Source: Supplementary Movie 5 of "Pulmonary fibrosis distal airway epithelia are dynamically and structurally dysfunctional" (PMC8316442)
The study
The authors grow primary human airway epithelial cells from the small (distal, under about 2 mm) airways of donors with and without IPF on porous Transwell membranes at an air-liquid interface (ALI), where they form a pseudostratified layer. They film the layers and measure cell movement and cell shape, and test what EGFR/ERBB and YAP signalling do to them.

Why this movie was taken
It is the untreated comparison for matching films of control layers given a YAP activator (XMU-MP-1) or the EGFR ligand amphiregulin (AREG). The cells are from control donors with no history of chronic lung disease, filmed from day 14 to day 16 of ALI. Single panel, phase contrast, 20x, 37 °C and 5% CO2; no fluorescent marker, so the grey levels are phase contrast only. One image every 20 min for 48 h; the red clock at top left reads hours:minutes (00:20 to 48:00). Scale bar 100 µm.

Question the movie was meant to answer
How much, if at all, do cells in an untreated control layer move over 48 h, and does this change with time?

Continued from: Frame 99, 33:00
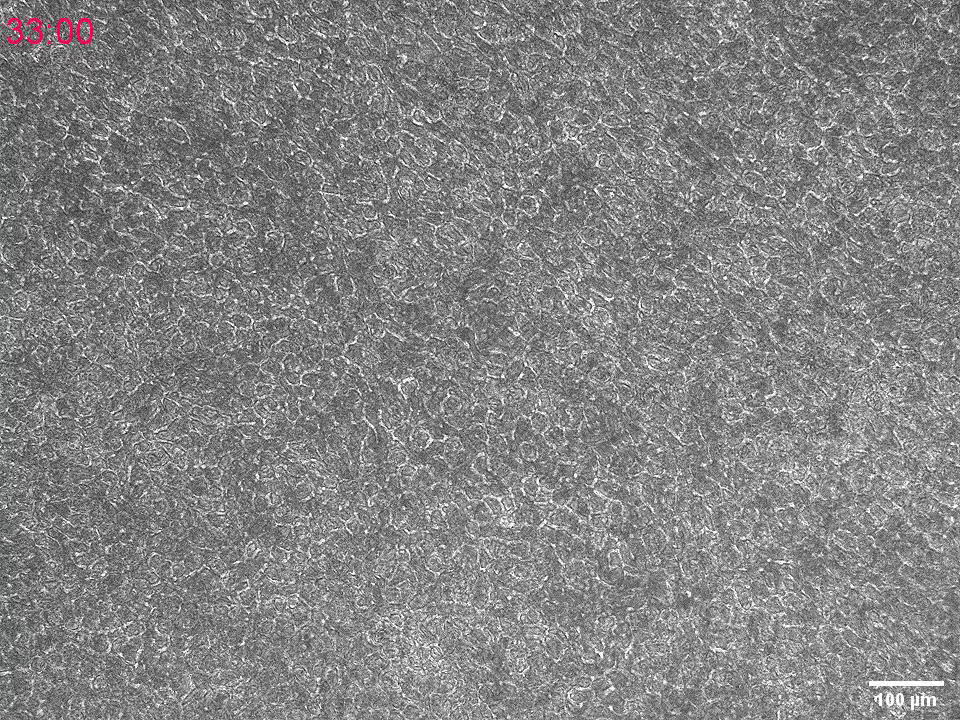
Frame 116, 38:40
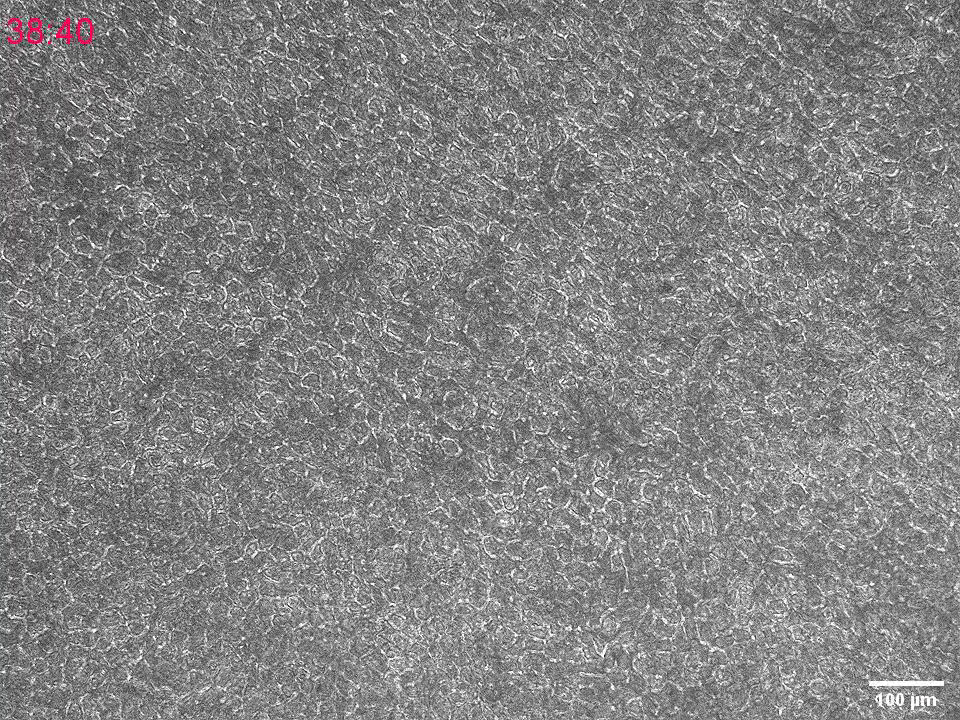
The control epithelium continues to settle. A typical patch now moves about 0.9 µm net in an hour and ends these 340 minutes only about 2 µm from its start, and the pattern of cell borders survives longer than in the preceding interval. Cells are not frozen: borders still flex by fractions of a micrometre to a few micrometres. They behave as cells confined by crowding and adhesion, with too little drive to push past one another.

Individual outlines agree. On the left of the layer, a rounded cell about 20–25 µm across can be recognised from 33:20 to 38:40 in nearly the same place. Just below the middle, another about 30 µm across is visible at 33:00 and again from 36:40 to 38:40, within about 10 µm. The bright branched border beside it has no clear match by the end, so local reshaping or an occasional exchange remains possible.

The bright cluster below the centre and the small ring in the upper right hold, which confirms a steady field. The upper region keeps its slant, and there is no stream or gap.

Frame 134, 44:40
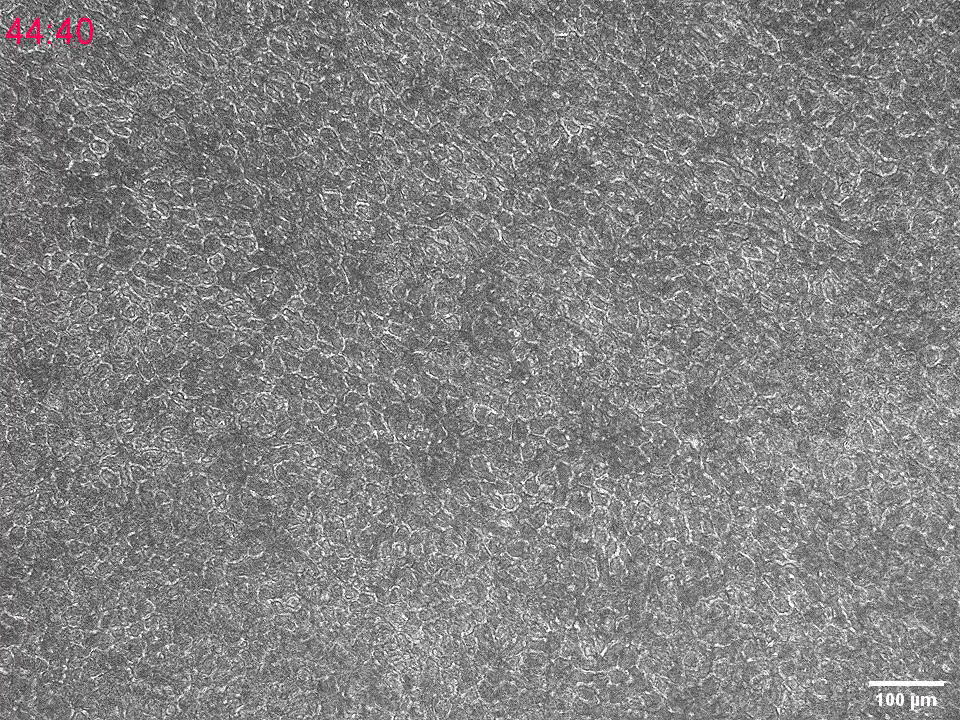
The control epithelium remains a confluent sheet with no net flow over these six hours, and its movement eases a little further. A typical patch moves about 0.85 µm net in an hour and about 2 µm in all, so its average progress over the interval is only about 0.3 µm per hour. The same rounded cell on the left of the layer, about 20–25 µm across, is recognisable from 38:40 to 42:40 at nearly the same place, and a looped group in the upper left also stays put. Crowding and adhesion are probably confining most cells for many hours.

Near the top of the layer, a bright branched border emerges around 41:40 and is seen in much the same place at 44:40. Right of centre, a bright patch about 10 µm across builds on a branched border from about 43:20 and remains at 44:40. It could be a cell-surface bulge, mucus or debris; it opens no gap and does not disturb the borders beside it.

Patches average over a few cells, so isolated exchanges remain possible. The upper region keeps its slant.

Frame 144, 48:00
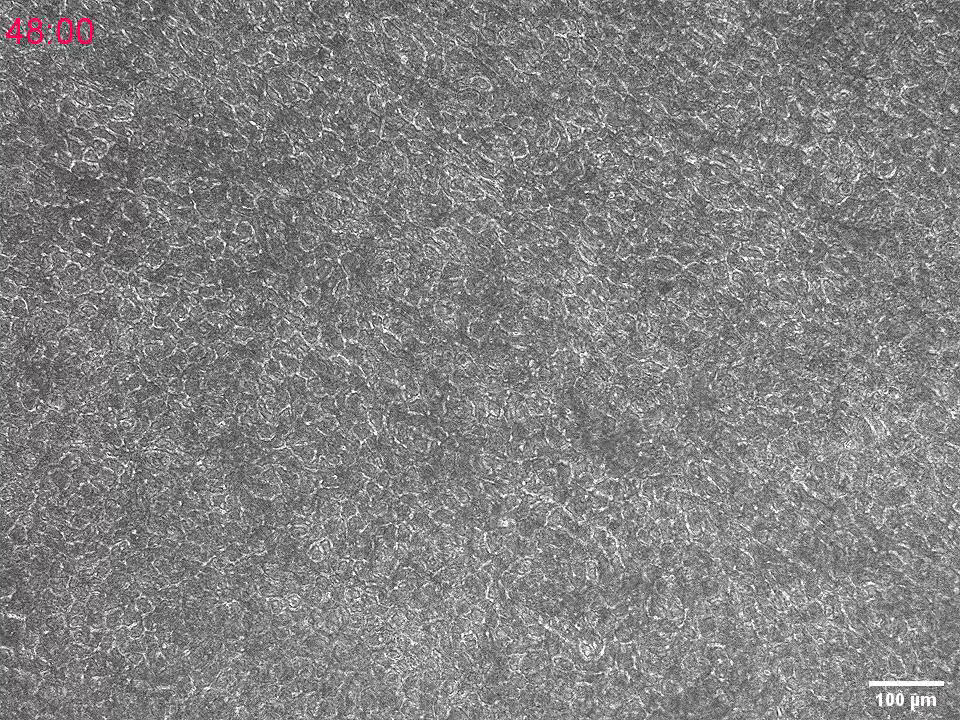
The control epithelium ends its second day as a confluent layer with no net flow, and as still as it has been in the film. A typical patch moves about 0.8 µm net in an hour, against about 2 µm between 01:40 and 03:40, and only 1.6 µm over these 200 minutes. A looped group of contours in the upper left stays within about 5–10 µm. The bright cluster below the centre and the small upper-right ring hold too, confirming a steady field.

The bright patch on the branched border right of centre is still present at 45:20 and gone by 45:40. The border runs on through its place without a gap, which favours mucus, debris or a brief bulge over a lost cell.

Borders still flex, so the cells are alive to force but caged, as expected where crowding and adhesion make neighbour exchange costly. Over 48 hours the layer therefore slows, quickly after its early regional drift and then gradually. Continued maturation could explain the slow part; adaptation to the microscope chamber is an alternative that this film cannot exclude. Occasional neighbour exchanges also cannot be ruled out.

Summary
The layer is a rebuilt small-airway epithelium. Basal cells on the membrane renew the surface cells, and junctions coupled to actomyosin bind each cell to its neighbours, so with no free edge a cell can move only with them or by exchanging places. From 00:20 to 48:00 the layer stays confluent, with no gap or sheet-wide stream. It is not perfectly still. In the first five hours cells in the lower left drift together toward the upper part of the layer, on average by about 10 µm, while those at the right edge shift the opposite way. The drift then stops. Afterwards cells jitter in place: a typical patch of a few cells ends each interval of three to six hours only 1.6–2.5 µm from its start, and many borders hold their places for hours. Crowding and adhesion probably cage them. Bright bodies in the middle and below the centre stay put for the whole film, so they are probably attached to the membrane and show a steady field.

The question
The movie largely answers it: the control cells move very little, and less with time. Net movement in one hour is about 2 µm at 01:40–03:40, 1.2–1.3 µm at 05:40–12:20, about 1 µm at 28:00–33:00 and 0.8 µm at 44:40–48:00. Most of the fall comes with the end of the early drift; a slow decline follows. Border patterns also last longer late in the film, as real slowing predicts. In the companion films, measured the same way from one image to the next, XMU-MP-1 and AREG layers move at roughly 40 µm per hour, and their borders are mostly unrecognisable after 20 minutes. Control steps of 1.2–2.3 µm per hour are more than ten times slower. Another study of airway layers called cells migratory above an average of 1.8 µm per hour [PMC13213797]; methods differ, but this layer falls from about that value to below it. A jammed sheet is the best reading. Patches average over a few cells, so occasional neighbour exchanges remain possible, fixed structures may make cells look slightly slower, and this is one field. Single-cell tracking with a membrane label would settle it.

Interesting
First, a regional drift occurs at the start and stops by about 05:40. It could be the last collective creep of a layer still jamming, or a response to handling, medium or temperature; faint fixed texture stays put beneath it, so simple stage movement is unlikely. Confidence is good that it happened and low about its cause. Film several fields after different rest times, with beads on the membrane.

Second, the movement keeps declining through the second day while borders still flex. Cells may pack more tightly as they mature, or their cortices may become less active. Confidence is moderate for the decline and low for the reason. Count cells and image junctions and myosin activity over days 14–16, with and without a myosin inhibitor.

Third, brief bright objects appear without leaving a gap: a 30–40 µm ring in the lower right that collapses into two remnants (16:00–16:40), a crescent (25:00) and a patch on a cell border (43:20–45:20). They could be rounding or dividing cells or extrusions, showing turnover within a crowded sheet, or simply mucus or debris. Confidence is very low. Use histone and caspase reporters and collect apical washes.

